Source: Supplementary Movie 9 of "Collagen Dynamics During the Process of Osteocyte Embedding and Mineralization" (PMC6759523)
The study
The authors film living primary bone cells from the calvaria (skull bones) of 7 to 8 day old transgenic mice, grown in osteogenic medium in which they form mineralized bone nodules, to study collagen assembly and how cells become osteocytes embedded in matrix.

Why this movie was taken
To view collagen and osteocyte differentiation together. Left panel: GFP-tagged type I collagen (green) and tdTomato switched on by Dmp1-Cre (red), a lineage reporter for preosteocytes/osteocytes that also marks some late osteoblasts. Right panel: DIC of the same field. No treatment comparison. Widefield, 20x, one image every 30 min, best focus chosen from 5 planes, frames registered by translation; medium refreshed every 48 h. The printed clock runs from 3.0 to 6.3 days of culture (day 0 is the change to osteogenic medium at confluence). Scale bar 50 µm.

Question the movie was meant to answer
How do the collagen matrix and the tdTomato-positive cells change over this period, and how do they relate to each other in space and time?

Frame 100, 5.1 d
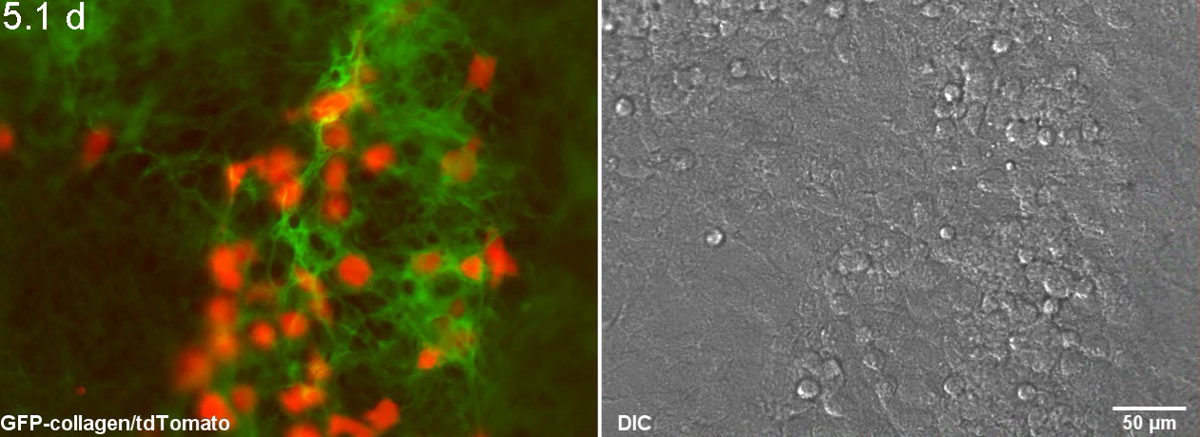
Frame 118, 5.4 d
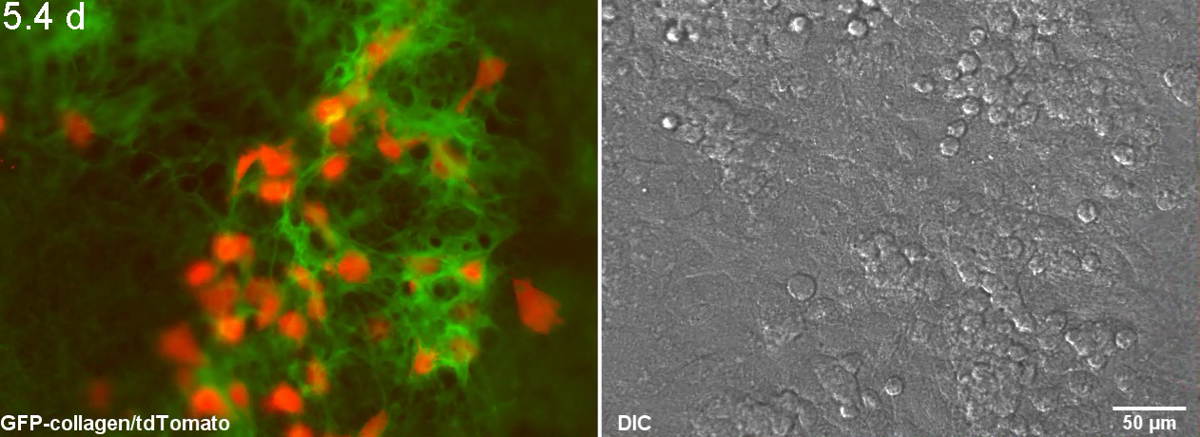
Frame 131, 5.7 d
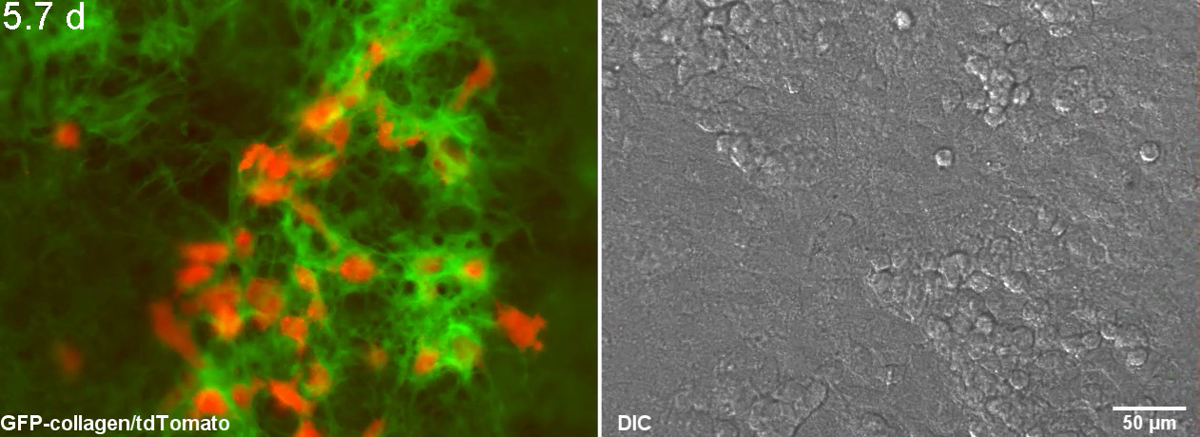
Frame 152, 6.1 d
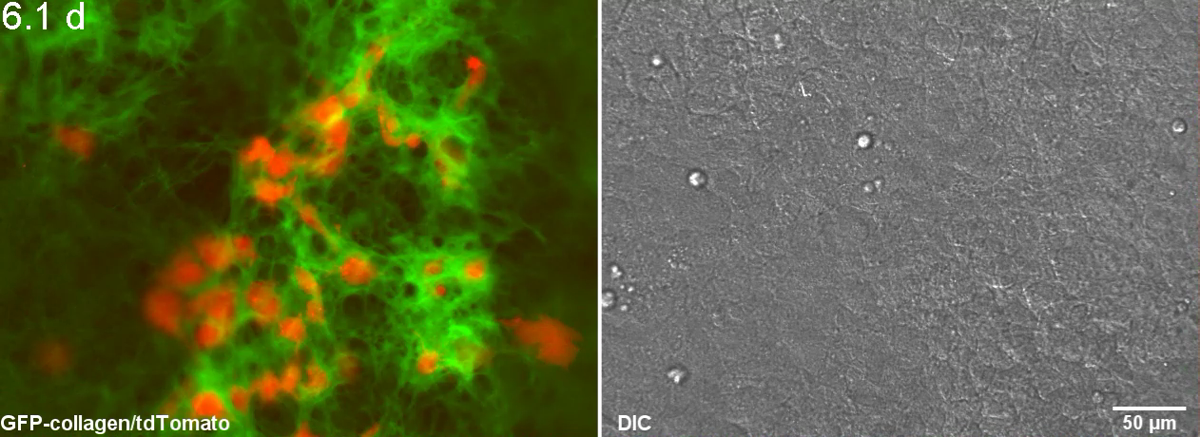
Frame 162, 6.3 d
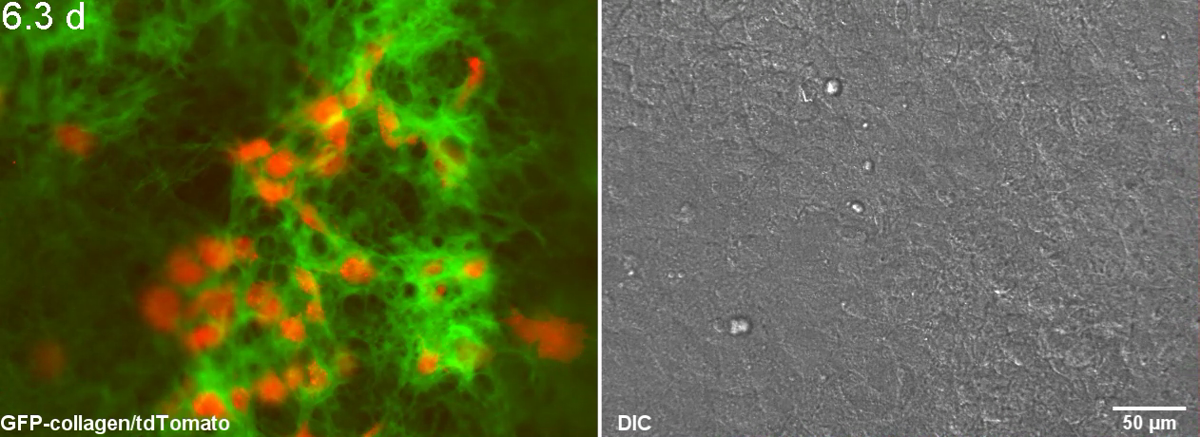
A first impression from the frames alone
A small tdTomato-positive profile visits one lacuna-like space, leaves it, and occupies the next. Seen: a small bright tdTomato spot is at a nearby opening at 5.3 d. One lies at the wall of a lower space at 5.4 to 5.5 d, both lower spaces are dark at 5.6 d, and one holds a tdTomato spot from 5.8 d to the end. The earlier spot may be a different object. Inference: this could be a process sampling sites, a small thin cell, or a cell fragment or vesicle being passed on or engulfed. Reversible dendrite extension is described in other osteocyte imaging, but a tip switching between pores and then lodging in one would be an unusual way to choose a position.

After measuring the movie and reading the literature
One bone cell shifts towards a neighbouring collagen hole
In one cell, the small red spots seen at neighbouring openings look like short-lived arms of that cell rather than one hopping object, and about half of its red signal then shifted into one opening, where it stayed until the film ended.

This is one event in one cell, 1 of 4 tdTomato cells that stay in this patch of mesh. Physical continuity could not be proved: the red bridge between the spots and the cell is no stronger than between many other close pairs in the film (79% of 108 scored as high or higher).

The first reader saw a small red profile visit one collagen-bordered space, leave and settle in the next. Positions and times are right; the single hopping object is not. In the red channel a spot sits above the upper-left cell at frames 110-111 and is gone half an hour later. From frame 113 a lobe lies at the wall of the lower-left hole. At frame 121, while that lobe is still bright, a finger enters the lower-right hole. It partly withdraws, and from frame 132 a thicker arm fills part of that hole until the end.

The strongest support is a signal balance. The body falls from 47.8 to 24.8 while the arm region rises from 8.6 to 32.1, with the sum constant to 2.5%. With drift correction and a buffer between regions, body and tip still move oppositely (-0.95), and the exchange reverses for some hours. None of 323 same-shaped boxes elsewhere met all criteria, although 10 showed anticorrelated transfer without a constant total. The boxes overlap and the thresholds were chosen afterwards. The balance shows that signal moved; it does not tell a stretched cell from one in the middle of moving.

The likeliest reading is a preosteocyte that had paused but not finally embedded, and was moving towards the next space after short-lived protrusions. Whether it would finish, return, or stay across both is unknown. Cause, 'sampling', 'choice' and passage through the wall are untested.

The source paper covers the core behaviour: several cells enter and leave more than one presumptive lacuna before embedding, shown in Fig. S2 and Movie 14. The Movie 14 cell also leaves a red tail in the first space as its body moves on. Movie 13 shows arms extended and withdrawn. The full sequence was found in 0 of 5 other movies; Movie 10 has no collagen channel. Outside bone, dendritic cells probe several channels and retract all but one (PMC7265309).

What is left as new is small: protrusions beside other openings before the shift, and signal divided between two places, in one cell. I class it as a new case of a known kind. A nuclear marker, membrane reporter and confocal stacks every few minutes would decide.

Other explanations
1. Second small tdTomato cell sliding beside or under the first (0.12). For: widefield overlap, non-diagnostic bridge, rounded tip brighter than the body. Against: no separate object is seen entering, and body loss matches arm gain.
2. Unconnected debris, vesicle or fragment (0.03). For: the frame 110-111 spot looks isolated in the merged image. Against for L1 and L2: final lobe is about half of the signal.
3. One immobile object moving through focus (0.02). Against: several positions, two at once, neighbours still in focus.
4. ROI or drift artefact (0.01). Against: drift-corrected, buffered measure agrees; 0 of 323 boxes match.
5. tdTomato switching on in a cell already in L2 (0.02). For: the paper's in-situ class; L2 dark before. Against: signal arrives as a finger from the L1 side and first retracts.

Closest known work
Nearest, opened: PMC6759523 (the source). Same culture and reporter; whole cells go from lacuna to lacuna before embedding. Left as new: protrusions beside other openings before the shift, and signal divided between two places at the end, in one cell.
Opened: PMC7265309. Dendritic cells put protrusions into all four channels, retract all but one and advance there. Same pattern; different cell, speed, setting and known mechanism.
Opened, passages only: PMC10863643. Osteocyte-like cells in hydrogels; no lacuna sampling in the passages found.
PMC2981593, tried from memory as earlier osteocyte imaging, is not in the open collection, so that literature is untested. Search summaries only, not opened: PMC9718876, PMC12307229, PMC9852429.

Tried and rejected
Independent hopping spot: rejected because L1 and L2 lobes coexist and the signal balances. Bridge as proof of one cell: dropped, since 79% of 108 other pairs score as high or higher; earlier, one neighbouring pair joined at 23-41, and the low join to the right-hand cell was at a larger distance and rose to 36 at frame 160. Anticorrelation alone: not specific, 10 of 323 boxes show it with transfer. The lower bright cell dimmed about 9%, so display intensity is not perfectly stable. Its two halves also gave -0.40 for short-term changes. DIC: crowded, another plane, no outline of this cell. Choice of lacuna: cannot be read from one event.

